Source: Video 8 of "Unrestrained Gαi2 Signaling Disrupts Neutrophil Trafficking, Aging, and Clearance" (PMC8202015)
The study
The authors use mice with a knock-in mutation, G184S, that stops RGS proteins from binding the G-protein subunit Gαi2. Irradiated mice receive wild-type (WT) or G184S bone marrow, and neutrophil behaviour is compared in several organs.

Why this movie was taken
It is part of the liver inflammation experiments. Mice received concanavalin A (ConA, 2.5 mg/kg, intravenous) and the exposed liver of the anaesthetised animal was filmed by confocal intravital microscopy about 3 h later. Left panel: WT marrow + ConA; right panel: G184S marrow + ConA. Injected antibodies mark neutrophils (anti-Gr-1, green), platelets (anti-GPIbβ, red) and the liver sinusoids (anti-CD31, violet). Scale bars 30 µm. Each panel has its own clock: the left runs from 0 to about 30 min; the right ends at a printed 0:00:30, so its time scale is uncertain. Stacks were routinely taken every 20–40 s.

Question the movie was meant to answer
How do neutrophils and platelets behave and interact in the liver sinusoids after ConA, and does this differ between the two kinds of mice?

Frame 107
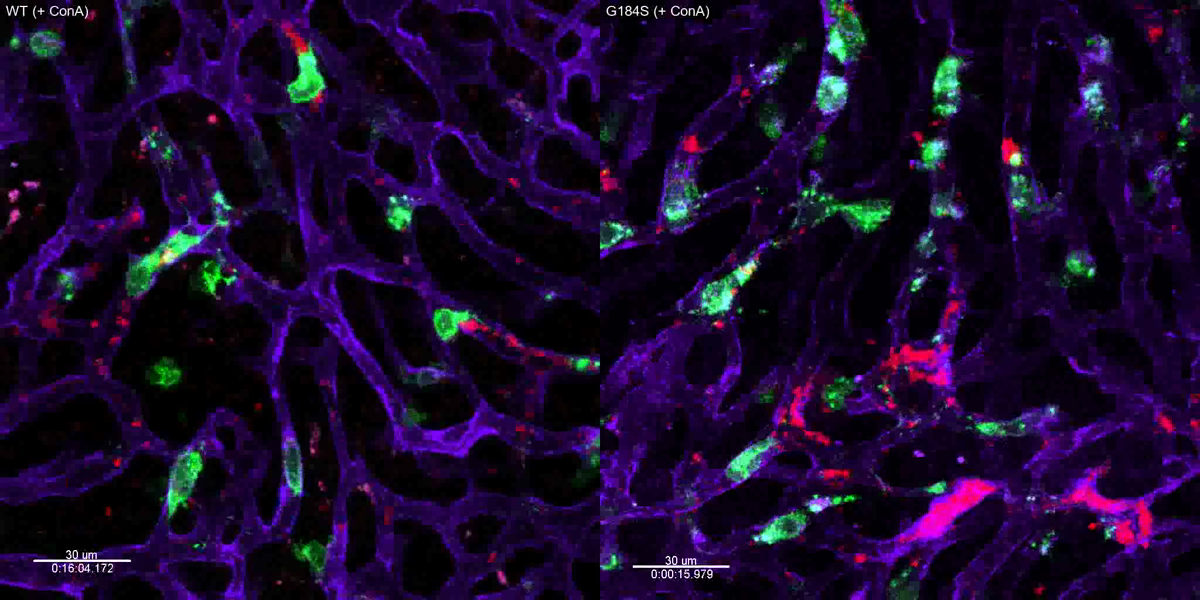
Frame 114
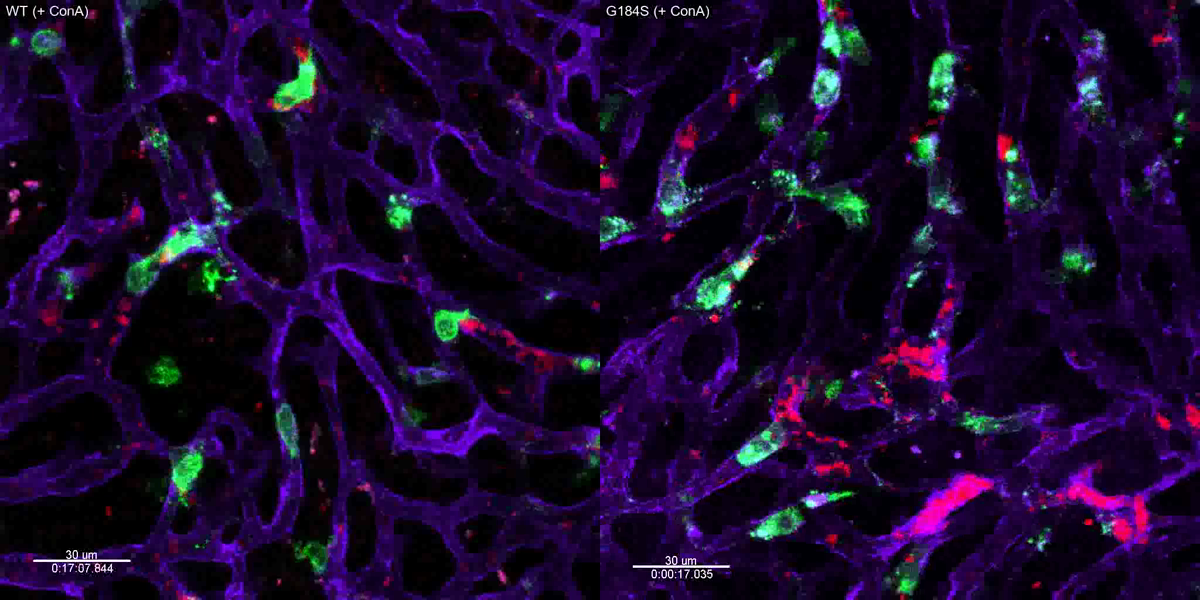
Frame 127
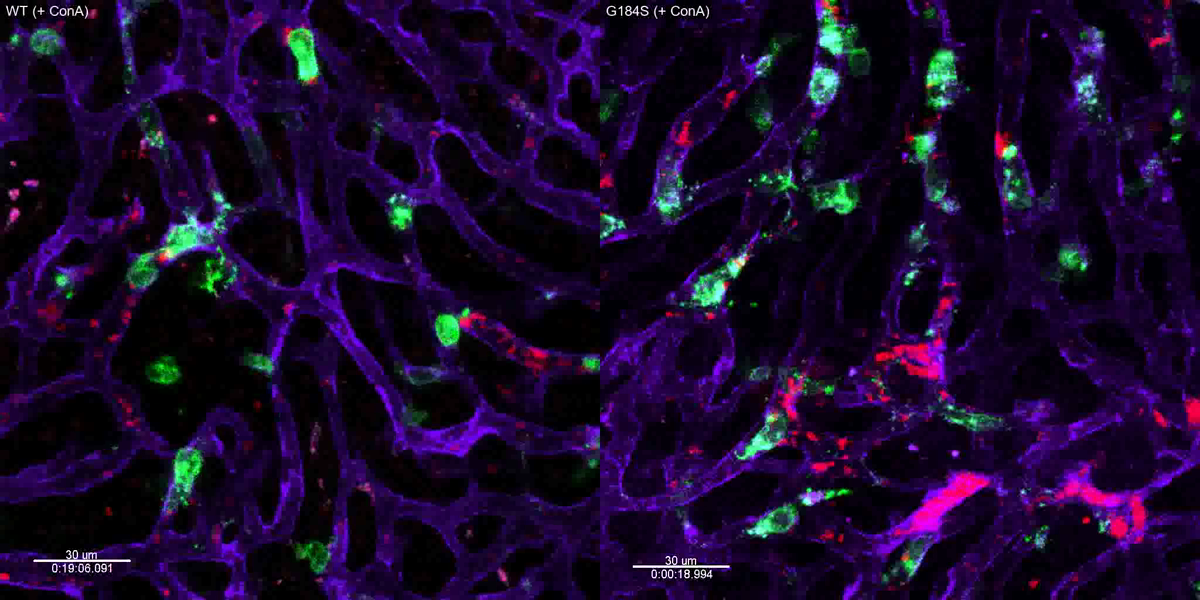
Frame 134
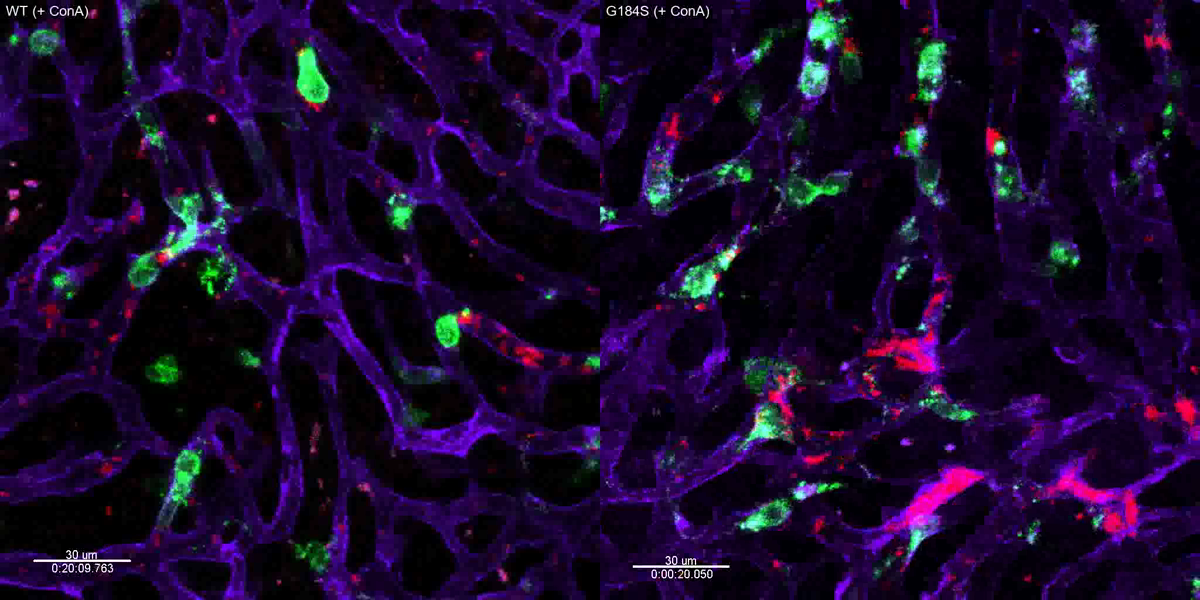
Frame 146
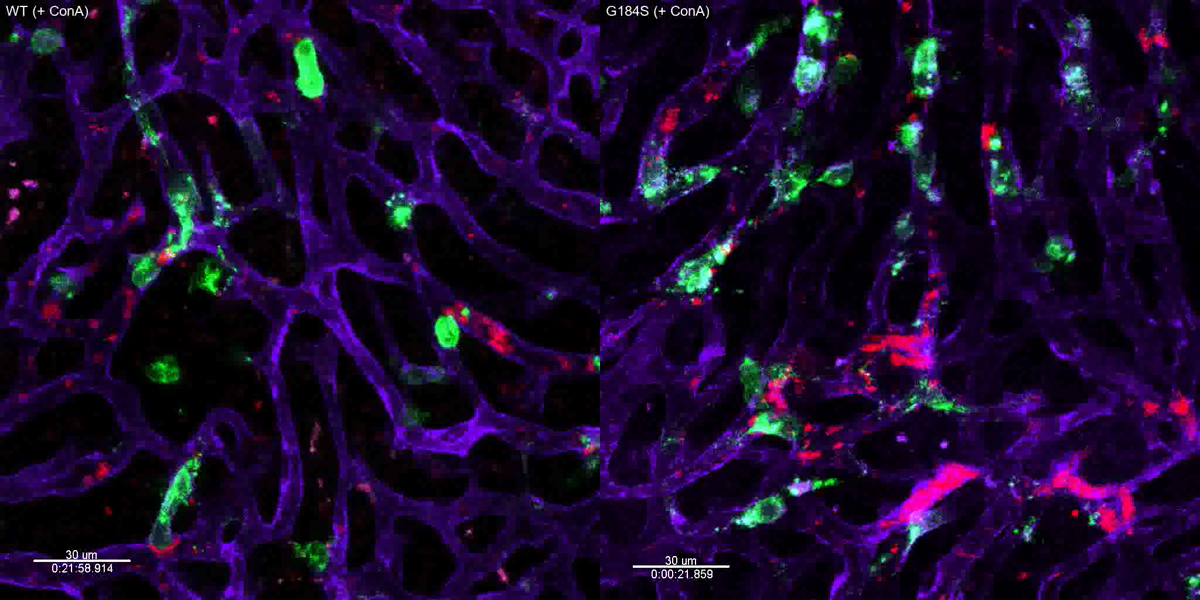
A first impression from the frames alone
A dim neutrophil appears to cross a platelet aggregate and return to its starting site. Seen: a round, dim Gr-1-positive cell occupies the gap between the central and large aggregates from frame 1. It shrinks there around frames 109-126. Over the same scans a similarly dim cell grows on the opposite side of the central platelets, with Gr-1 signal bridging both sides near frames 126-137. Around frames 182-194 a dim cell extends back across and rounds up at nearly the original offset from the aggregate, allowing for drift. Inference: the earlier notes treated these as separate cells changing depth, but the paired loss and gain, and the return to the same place, fit one neutrophil squeezing over, under or through the platelets twice. If so, this aggregate is neither a barrier nor a trap, and the cell may be held by a local cue.

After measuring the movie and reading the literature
Neutrophil leaves, meets platelet clump, reappears at base
In one event in one inflamed mouse liver, a dim neutrophil left its resting spot and merged in the image with other cells around a small platelet clump, and about ten scans later a similar cell re-formed near that spot; the flattened movie cannot show that it was the same cell or that it crossed the clump.

The movement is real, but its reading as one cell crossing a platelet clump twice goes beyond the movie. The deciding test, following the cell through depth while it overlaps its neighbours, cannot be run on this projection. This is one event in one animal.

Three facts speak against the one-cell account. A second Gr-1 object sits on the left from the first scans, and a bright core persists there after the returning cell appears. Gr-1 summed over right, middle and left is not conserved: about 55-75 before departure, 104 at the peak, then 47; the merged object has the area of about two cells. In scans 22-24 a bright neutrophil from below covers the same spot and the dim cell cannot be followed. The first reader's refuting condition, two objects at once, is partly met.

What is seen: after local registration over about 31 scans, a dim neutrophil stays beside a platelet-filled branch, then shrinks from frame 113. Signal builds over the platelets and then on their left, with a connected bridge and a tail towards home. The site is empty by frame 160. From frame 173 to 193 signal moves stepwise from above the platelets back to the site. The cell there ends about 0.5 um from the long-term centre, or 1.5 um by three-scan averages. Vessel sharpness and a fixed fleck do not change, so focus loss alone is unlikely. Gr-1 over the whole neighbourhood is roughly level, so no newcomer is needed, but this does not say which cell returned.

I favour an out-and-back visit by the same neutrophil (0.55); full passage to the far side and back is less likely (0.25). Both are inferences. Precise return is weak evidence, because three other sites were reoccupied within 2.1-4.4 um by cells of unknown identity. The bright neutrophil also made two approaches and withdrawals. Refilled sites number 8 of 122 in G184S and 10 of 88 in WT, but they reduce to 5 and 2-3 locations, so I make no claim about frequency or genotype. The apparent coupling of the two neutrophils is not established. A holding cue is untested.

The source paper reports clots, aggregates and fragments, not this sequence. Neutrophils visiting neighbouring thrombi are described in flow chambers; migration through thrombi in vivo is the title of a paper I could not open. What remains new is one uncertain liver example.

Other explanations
1. Exchange among two or three neighbours (about 0.35): the home cell enters the aggregate region and is hidden in projection; the left or another cell takes the pocket. For: merged area and Gr-1 of about two cells, left object always present, identity gap, changed colour, other sites refilled to within a few um. Against: similar size; the left core is still present after the return.
2. Depth or focus change alone (about 0.1). For: fastest drift coincides. Against: bridge, tail, stepwise return, steady fleck and CD31 sharpness.
3. Passive sloshing by flow reversal: bright-cell distance and home occupancy co-vary (r = 0.68), but 2 of 30 circular shifts are as strong, so the coupling is not established; the cells also converge from different sides. Low, not excluded.
4. A local holding cue: untested; pocket geometry would give the same resting place.
5. Compression: settled last frame of each scan used; unlikely to make the sequence.

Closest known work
Nearest opened: PMC10443630 (passages). Human leukocytes, mostly neutrophils, crawl on and around platelet thrombi in a flow chamber, mean 90 um/h, regularly visiting adjacent thrombi, with temporary or permanent location at a thrombus. Same: cells visit thrombi and leave. Different: in vitro, human. Left as new: only a single in vivo liver example of a visit followed by reoccupation of the off-thrombus site.
PMC3953078 (Ghasemzadeh 2013; could not be opened; known from its title as cited): CXCL7/NAP-2 promotes directed intravascular leukocyte migration through platelet thrombi. It may already cover passage through a thrombus; return unchecked.
PMC5946029 (passages): adherent, crawling neutrophils interact with platelets; no return in the passages read.
PMC8485030 and PMC5742122 (abstracts only): patrolling monocytes; a different cell.

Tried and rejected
Three-region Gr-1 conservation as proof of one cell: failed. Whole-neighbourhood conservation: roughly level but cannot assign identity. Colour fingerprint: changed, over CD31 and platelet signal, so inconclusive. Re-docking precision as a mark of identity: weak; the bright cell's 0.04 um in a check is not used because its area suggests the window cut it off. Coupling of the two neutrophils: 2 of 30 shifts as strong. First refill detector missed the target and its counts (including 100 of 262 in Video 7) are not used; the second finds it, but its site counts overstate independent events. Whole-field registration underestimated local motion. Searches found no direct match in open titles and abstracts.

